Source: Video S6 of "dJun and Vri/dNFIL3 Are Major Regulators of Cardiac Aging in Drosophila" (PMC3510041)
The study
The authors compare gene expression in young and aging adult fly hearts, then alter candidate genes in the adult heart, or give drugs, and measure heart performance in intact flies at different ages.

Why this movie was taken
It is the drug-treatment example in the part testing oxidative stress. A 60-day-old male (w/Y;UAS-mitoGFP/+; Hand-GS/+) received EUK-8 (0.2 mM), a synthetic superoxide dismutase and catalase mimetic, from age 30 days. RU486 in the food switches on mitochondria-targeted GFP in the heart. The anaesthetised fly, fixed by its wings, is filmed through the cuticle under a fluorescence stereomicroscope; bright signal in this single greyscale panel is GFP labelling the cardiac tube. Video S3 is an untreated fly of the same genotype and age. Recordings were made at 32 frames/s (1000 frames); this file plays at 10 fps. Only about half its frames are distinct, so the real interval per frame is unsure. No scale or clock is given.

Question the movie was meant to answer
How does the heart of this treated old fly beat, in rate, regularity and width?

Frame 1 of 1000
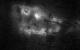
The fly heart is a tube one cell thick under the dorsal abdominal cuticle, widest at its front conical chamber and narrowing toward the tail. Its cardiomyocytes, striated and packed with mitochondria, contract spontaneously: calcium enters and is released from stores, circular myofibrils narrow the tube and push haemolymph along, then potassium currents repolarise the cells, calcium is cleared and the tube widens, refilling through valved ostia. Each beat costs ATP, and mitochondrial respiration also leaks superoxide. In other work, old fly hearts beat more slowly and less regularly, and oxidative damage to channels, calcium handling and myofibrils is a plausible contributor. EUK-8 removes superoxide and peroxide, so this heart tests how a 60-day-old tube beats after 30 days of that protection; one movie cannot show rescue without the untreated fly.

Here mitoGFP marks two flanking bands around a dimmer interior, probably the chamber walls and lumen, broad at one end and tapering toward the other, which is probably posterior. Hand also drives expression in pericardial nephrocytes, so the ring with a dark centre and the brightest spot beside the tube may be these cells rather than muscle. The phase of the beat cannot be judged yet; wall movement will have to reveal it.

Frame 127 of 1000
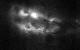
The cardiomyocytes contract and relax over and over, so this treated 60-day-old heart is beating with a large change in width. About 16 to 19 narrowings have passed since the first frame, which now reads as close to diastole. The rhythm is uneven: around frames 93 to 101 the chamber rests wide open (about 0.3 s if 32 frames/s holds), then from frame 109 it closes five times, once every four frames, nearly twice as fast as the average so far. Pacemaker firing therefore seems to vary from beat to beat. At each full squeeze the mitoGFP bands merge, and the chamber's outer width falls by roughly 40%. The narrower posterior part contracts in the same views, by about 30%. Now the chamber is only partly narrowed, just after one closure. The mitoGFP flare at the tightest squeeze probably comes from mitochondria crowding and opposite walls overlapping as the wall thickens and shifts in focus, not from new GFP.

The brightest spot moves inward with the wall, so it is wall muscle or a cell attached to it. The dark centre of the ring and a second dark-centred spot across the chamber keep their places while the wall slides past, so they are more likely fixed overlying structures or anchored cells than ostia in the muscle.

Closures often fill a single view, so some may be missed and the count is a minimum.

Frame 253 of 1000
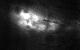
The chamber wall keeps cycling between nearly full closure and wide relaxation, with about 17 or 18 contractions since frame 127. After one full closure at frame 129 the chamber showed only partial narrowings for about 15 frames, then a stretch near frames 145 to 149 when it stayed narrowed over three successive distinct views. These could be weak or prolonged contractions, or full beats caught in mid-phase. From frame 157 a steadier series followed, mostly one closure every six to eight frames (about 4 to 5 per second if 32 frames/s holds), with one or two longer rests. Now the mitoGFP bands are only slightly apart, in a brief closure with open views just before and after. Such repeatable shortening suggests that calcium release, cross-bridge cycling and calcium removal still work well in these old cardiomyocytes. It does not point to EUK-8, because in other work ageing flies keep their depth of contraction while relaxation slows (PMC5362267). The flare returns with each squeeze and fades on reopening, supporting crowding and overlap over new GFP.

The narrower part behind the chamber draws inward in the same views, so no delay between the two regions can be seen at this sampling. The two dark-centred spots still barely move, which again favours fixed structures or anchored pericardial cells over ostia.

The beat is thus repeated but not evenly spaced, and any closure falling between views is not counted.

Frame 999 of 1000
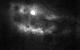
The cardiomyocytes are relaxed again at the end of the recording, after at least 100 to 120 further contractions since frame 253. The walls that almost touched then now flank a broad lumen about as wide as at the first frame, and both relaxed width and depth of closure stayed steady throughout. The muscle therefore still releases its tension fully, which needs repolarisation, calcium removal and ATP to detach cross-bridges; it is not stuck in contracture and did not weaken.

The rhythm stayed uneven. The chamber rested wide open for about 8 to 10 frames near frames 529 and 799 (0.25 to 0.3 s if 32 frames/s holds), while from frame 549 it closed six times, once every four frames. Near frames 299 and 943 it stayed narrowed over several views, either long contractions or beats sampled at matching moments. There was no arrest longer than the short rests, and no fibrillation-like quivering lasted. The last 30 frames hold a steady series, one closure every six frames.

The narrower posterior part has opened too, so both regions are relaxed together. The mitoGFP flare is gone and the walls are thin bands again. The brightest spot has moved outward with the wall, so it is probably attached, while the two dark-centred spots have hardly shifted, favouring fixed structures. The faint strand across the lumen may be a wall fold or valve tissue.

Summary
The fly heart is a self-paced muscular tube. Calcium triggers circular myofibrils to narrow it and push haemolymph along; repolarisation and calcium removal then let it widen and refill. ATP is needed for both phases, and its mitochondrial supply also generates the oxidants that EUK-8 removes. MitoGFP outlines the chamber walls. The chamber went through at least 130 deep closures and about 155 narrowings in all: some 16 to 19 by frame 127, another 17 or 18 by frame 253, and 100 to 120 by frame 999 (about 31 s if 32 frames/s holds). Relaxed width and depth of closure stayed steady throughout. Beats came in fast runs, steadier series and short rests. The posterior part narrowed in the same views as the chamber, somewhat less. This old muscle could therefore shorten deeply and relax fully, with no lasting contracture or arrest. The mitoGFP flare came with contraction and faded on relaxation, so it probably reflects crowded mitochondria, overlapping walls and focus, not new protein.

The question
The movie answers most of this. Width: the chamber's outer width falls by about 40% at each full closure and returns to the same diastolic width; there is no scale, so I can give no absolute diameter. Rate: narrowings come on average every 6.4 frames, about 5 per second if 32 frames/s holds for the file's frames. It is a minimum, because closures often fill one distinct view and some may be missed; the rate would be about twice that if only the distinct frames were taken at 32 per second. Regularity: the beat is moderately irregular, with intervals mostly of 4 to 10 frames and a spread of about 36% of the mean. Coarse sampling adds to that spread, but a steady rhythm at this rate would not leave rests of 8 to 10 frames. The untreated fly of the same age (Video S3) is slower and less regular by the same count: about 109 narrowings, a spread of 60%, and one rest of about 36 frames, over 1 s. The 10-day-old fly (Video S1) shows about 170, in a noisier recording. The difference between the two old flies fits a benefit from EUK-8, but with one fly each it cannot show one.

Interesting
1. In some 30 views the chamber is wide but the walls and brightest spot sit further toward the tail, while the dark-centred spots stay put. Frame 1 is one of these views. The shift is not lasting, and a closure usually follows, so the heart probably slides tailward as each contraction begins. Pull from the longitudinal muscle or from posterior segments is a guess. Faster imaging with the ventral longitudinal and alary muscles labelled would test this.

2. The brightest spot travels with the wall and stays compact. It could be a mitochondria-rich cardiomyocyte region or an attached pericardial cell. Confidence is low; confocal imaging with muscle and nephrocyte markers would decide.

3. Rests and fast runs alternate within one recording. This could reflect unsteady pacemaker firing, a switch between pacemakers at the two ends of the heart, or nervous input under anaesthesia. The unevenness is fairly sure, its cause a guess. Calcium imaging along the tube at a higher frame rate, in young, old and treated flies, would separate these.

